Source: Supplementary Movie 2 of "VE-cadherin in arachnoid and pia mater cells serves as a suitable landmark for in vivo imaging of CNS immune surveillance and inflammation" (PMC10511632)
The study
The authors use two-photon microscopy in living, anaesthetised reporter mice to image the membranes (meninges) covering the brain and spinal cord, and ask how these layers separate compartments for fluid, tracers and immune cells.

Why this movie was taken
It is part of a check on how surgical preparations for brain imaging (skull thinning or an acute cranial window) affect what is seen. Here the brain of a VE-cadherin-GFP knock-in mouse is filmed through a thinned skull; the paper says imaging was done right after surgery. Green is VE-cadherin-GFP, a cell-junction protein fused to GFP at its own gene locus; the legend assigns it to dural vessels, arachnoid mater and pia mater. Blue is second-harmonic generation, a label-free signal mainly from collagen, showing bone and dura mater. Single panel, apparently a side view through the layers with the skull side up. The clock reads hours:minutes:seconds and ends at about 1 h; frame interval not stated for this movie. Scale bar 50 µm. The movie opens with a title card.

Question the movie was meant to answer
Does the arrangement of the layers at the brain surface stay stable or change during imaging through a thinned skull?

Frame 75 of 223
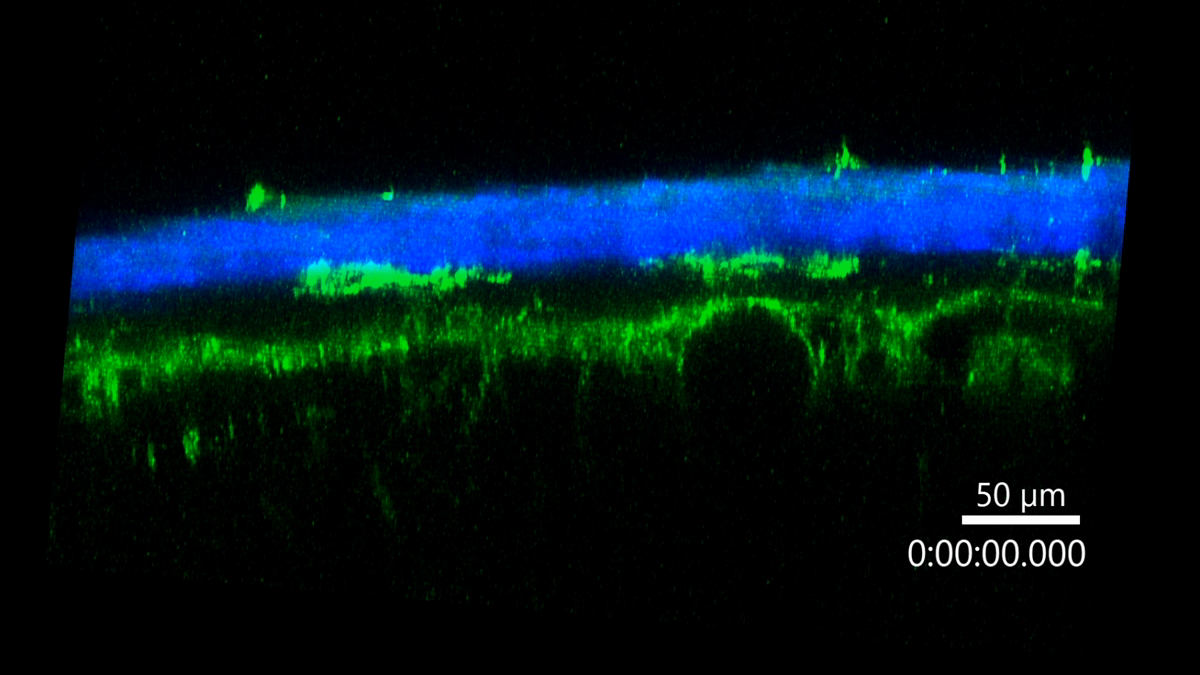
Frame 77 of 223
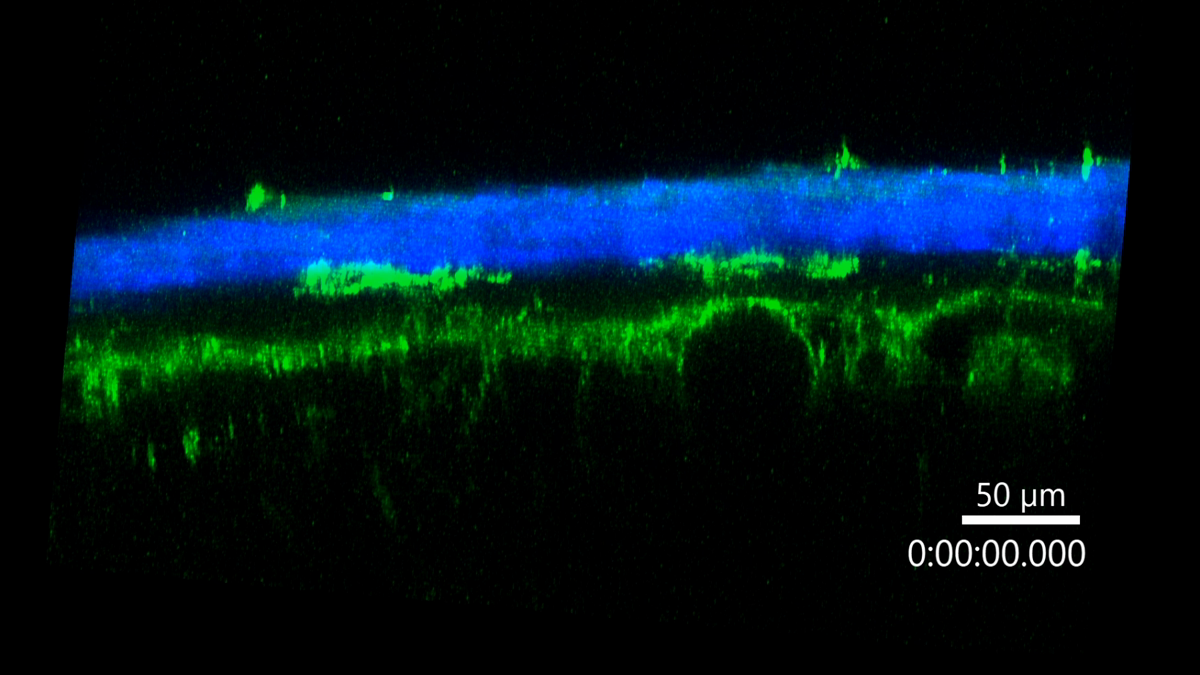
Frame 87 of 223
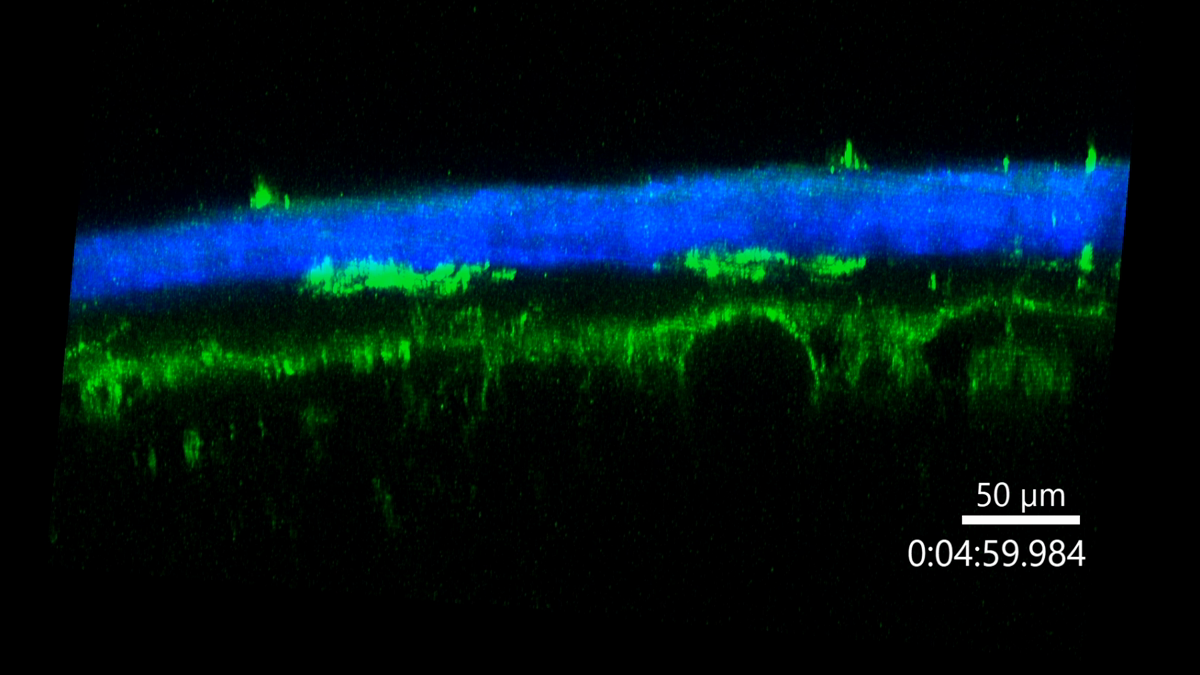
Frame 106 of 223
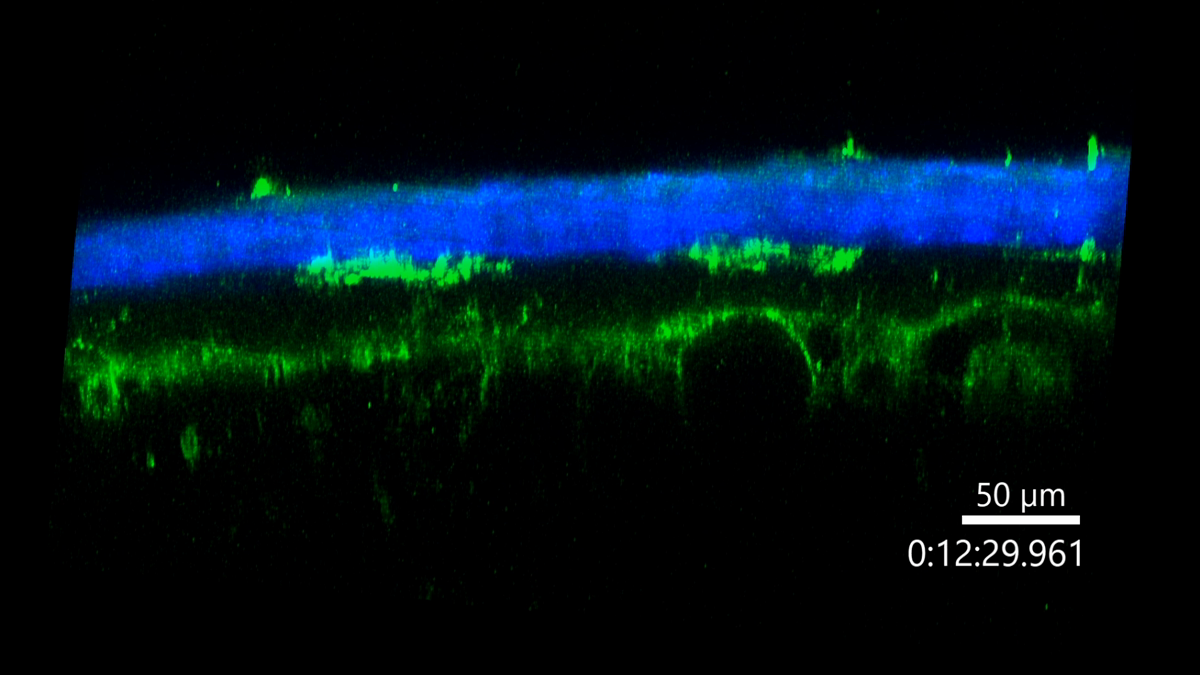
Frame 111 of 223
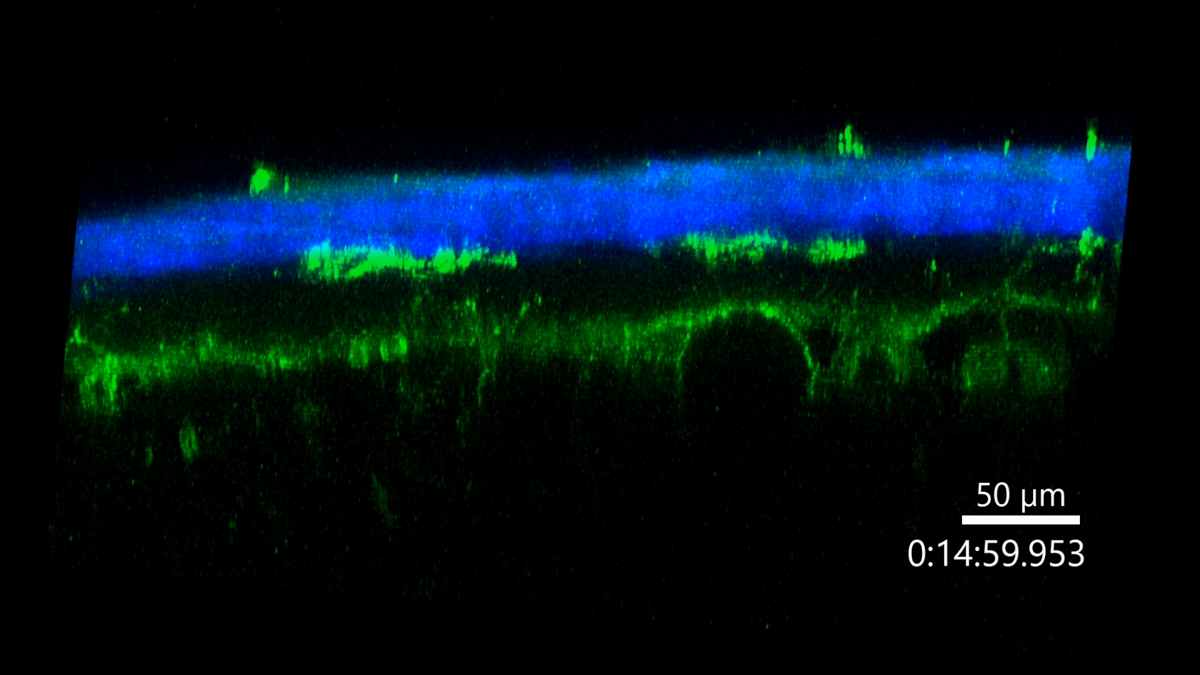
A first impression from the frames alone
The dura-leptomeninges gap grows by a similar absolute amount everywhere, adding to an unequal starting interval, and slows toward the end. Seen: the interval grows from about 10 to 34 µm over the vessel and from about 20 to 40 µm away from it. The gains are similar although the starting widths differ about twofold. Opening is fastest in the first half hour and nearly stops after 50 min. The large vessel keeps its width, and shared drift in either direction never closes the gap. Widening itself is announced by the title; the additive, decelerating pattern is not. Inference: the brain surface is parting from the dura as a sheet, not by stretching each site in proportion. The initial interval may therefore combine a fixed unlabelled layer (inner dura or dural border cells) with a cleft already opening. Slowing would fit pressures coming into balance.

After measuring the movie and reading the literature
Brain surface parts evenly from the dura
In one mouse imaged through freshly thinned skull, the thin inner membranes of the brain moved about 25 µm away from the outer membrane over an hour, by nearly the same distance at all nine places measured in one side view, and the opening slowed but did not clearly stop.

What cannot be tested comes first. This is one animal and one side view; no other movie of the paper offered here is a brain time-lapse, and there is no intact-skull control, pressure record or tracer in this film. The cause of the opening is therefore unknown.

What is seen: dura and leptomeninges, normally in contact, part after skull thinning. The film has 25 real time points. Over the large surface vessel the gap goes from 10.2 to 33.5 µm; at three other sites from 16-26 to 39-47 µm. All 9 of 9 lateral segments widen, by 22.6-28.7 µm, and 8 of 9 are within 10% of the mean. A common gain fits to 1.4 µm RMS, proportional growth to 3.3 µm. The match is not perfect: gain tends to rise from left to right (p = 0.09). Dural vessels stay with the dura, so drift and dimming do not explain it.

Slowing is real in 9 of 9 segments, from 0.57 to 0.29 µm/min. 'Nearly stops after 50 min' holds in only 2 of 9; the mean is still 0.22 +/- 0.04 µm/min.

I read this as a nearly rigid surface leaving a flat dura. The uneven start is then mostly the vessel bulge, and additive gain is simple geometry, needing no fixed hidden layer. Whether cortex comes along is less sure. Six of 8 boxes below the surface end as far down as the surface itself (7.6-9.7 µm), two fail, and only two separate sites are truly deep. An earlier chained track had deep spots lagging by up to 4 µm at 50 min before matching at 60.

Clock zero is probably 15 min after surgery. Extrapolated back, 9-12 µm had already opened; this is inference.

In other thinned-skull animals, blood-borne dextran lies in this gap, favouring a space outside the arachnoid barrier. A split within the arachnoid is not excluded here. Spinal cord movies, a different preparation, show no such gap.

The nearest known work is the source paper. It reports the widening, pictures this movie and plots area at two times for 13 videos, calling the space artefactual. Some of its cranial-window points stay near zero, so I do not generalise. Related papers describe cleavage at the dural border layer or displaced membranes. What is left as new is the evenness and timing of a known surgical artefact in one field.

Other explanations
1. Drift, focus or bleaching mimicking widening: under 3%. Against: dural vessels fixed to SHG, steady SHG band, pattern-based tracking.
2. Proportional stretching: about 5%. Against: RMS 3.3 against 1.4 µm.
3. Surface descends but cortex stretches or swells a little: about 20%. For: the transient lag in chained tracking and only two separate deeper sites. Against: matching end positions.
4. Split inside the arachnoid, barrier cells left on the dura: about 15%, on a separate axis from 2 and 3. For: barrier cells stay on the skull when brains are removed; they are unlabelled here. Against: plasma tracer in the gap, in other animals.
5. Fixed unlabelled inner dural layer plus growing cleft: compatible, not tested.
6. Causes (CSF loss, lower pressure, brain shrinkage, exudation from dura, bleeding): not separable.

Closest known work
Nearest: PMC10511632 (source, opened). Same movie and same widening, plus pooled area at two times. Left as new: similar gain in 9 of 9 segments, slowing in 9 of 9, and partial evidence that shallow cortex moves along.
PMC10722698 (opened, passages): says the subdural space is created by separation between dura and dural border layer, and that membranes are displaced in fixed tissue; no live opening kinetics in the passages read.
PMC11149175 (opened, whole commentary): membranes detach in hyperosmotic processing; fixed tissue.
PMC13296420 (opened, passages): dural border layer as a weak plane that cleaves; human haematoma review.
Thinned-skull method papers PMC5595162, PMC9163199, PMC5249218 were seen only as search summaries.

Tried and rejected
Column peaks for the leptomeninges jumped to dural vessels or strands at some positions; replaced by template tracking. Absolute up/down split between bone and brain rejected because of active drift correction. Fitted plateau rejected, since tau is as long as the recording. Deep boxes d3 and d6 jump (19.9 then 4.2 µm; -4.2 µm) and were not counted as support or refutation. A scale-bar script failed on Movie 5; in the rerun the dura-arachnoid distance is usable but arachnoid-pia values are not relied on. 'Nearly stops after 50 min' rejected: true of 2 of 9 segments only.

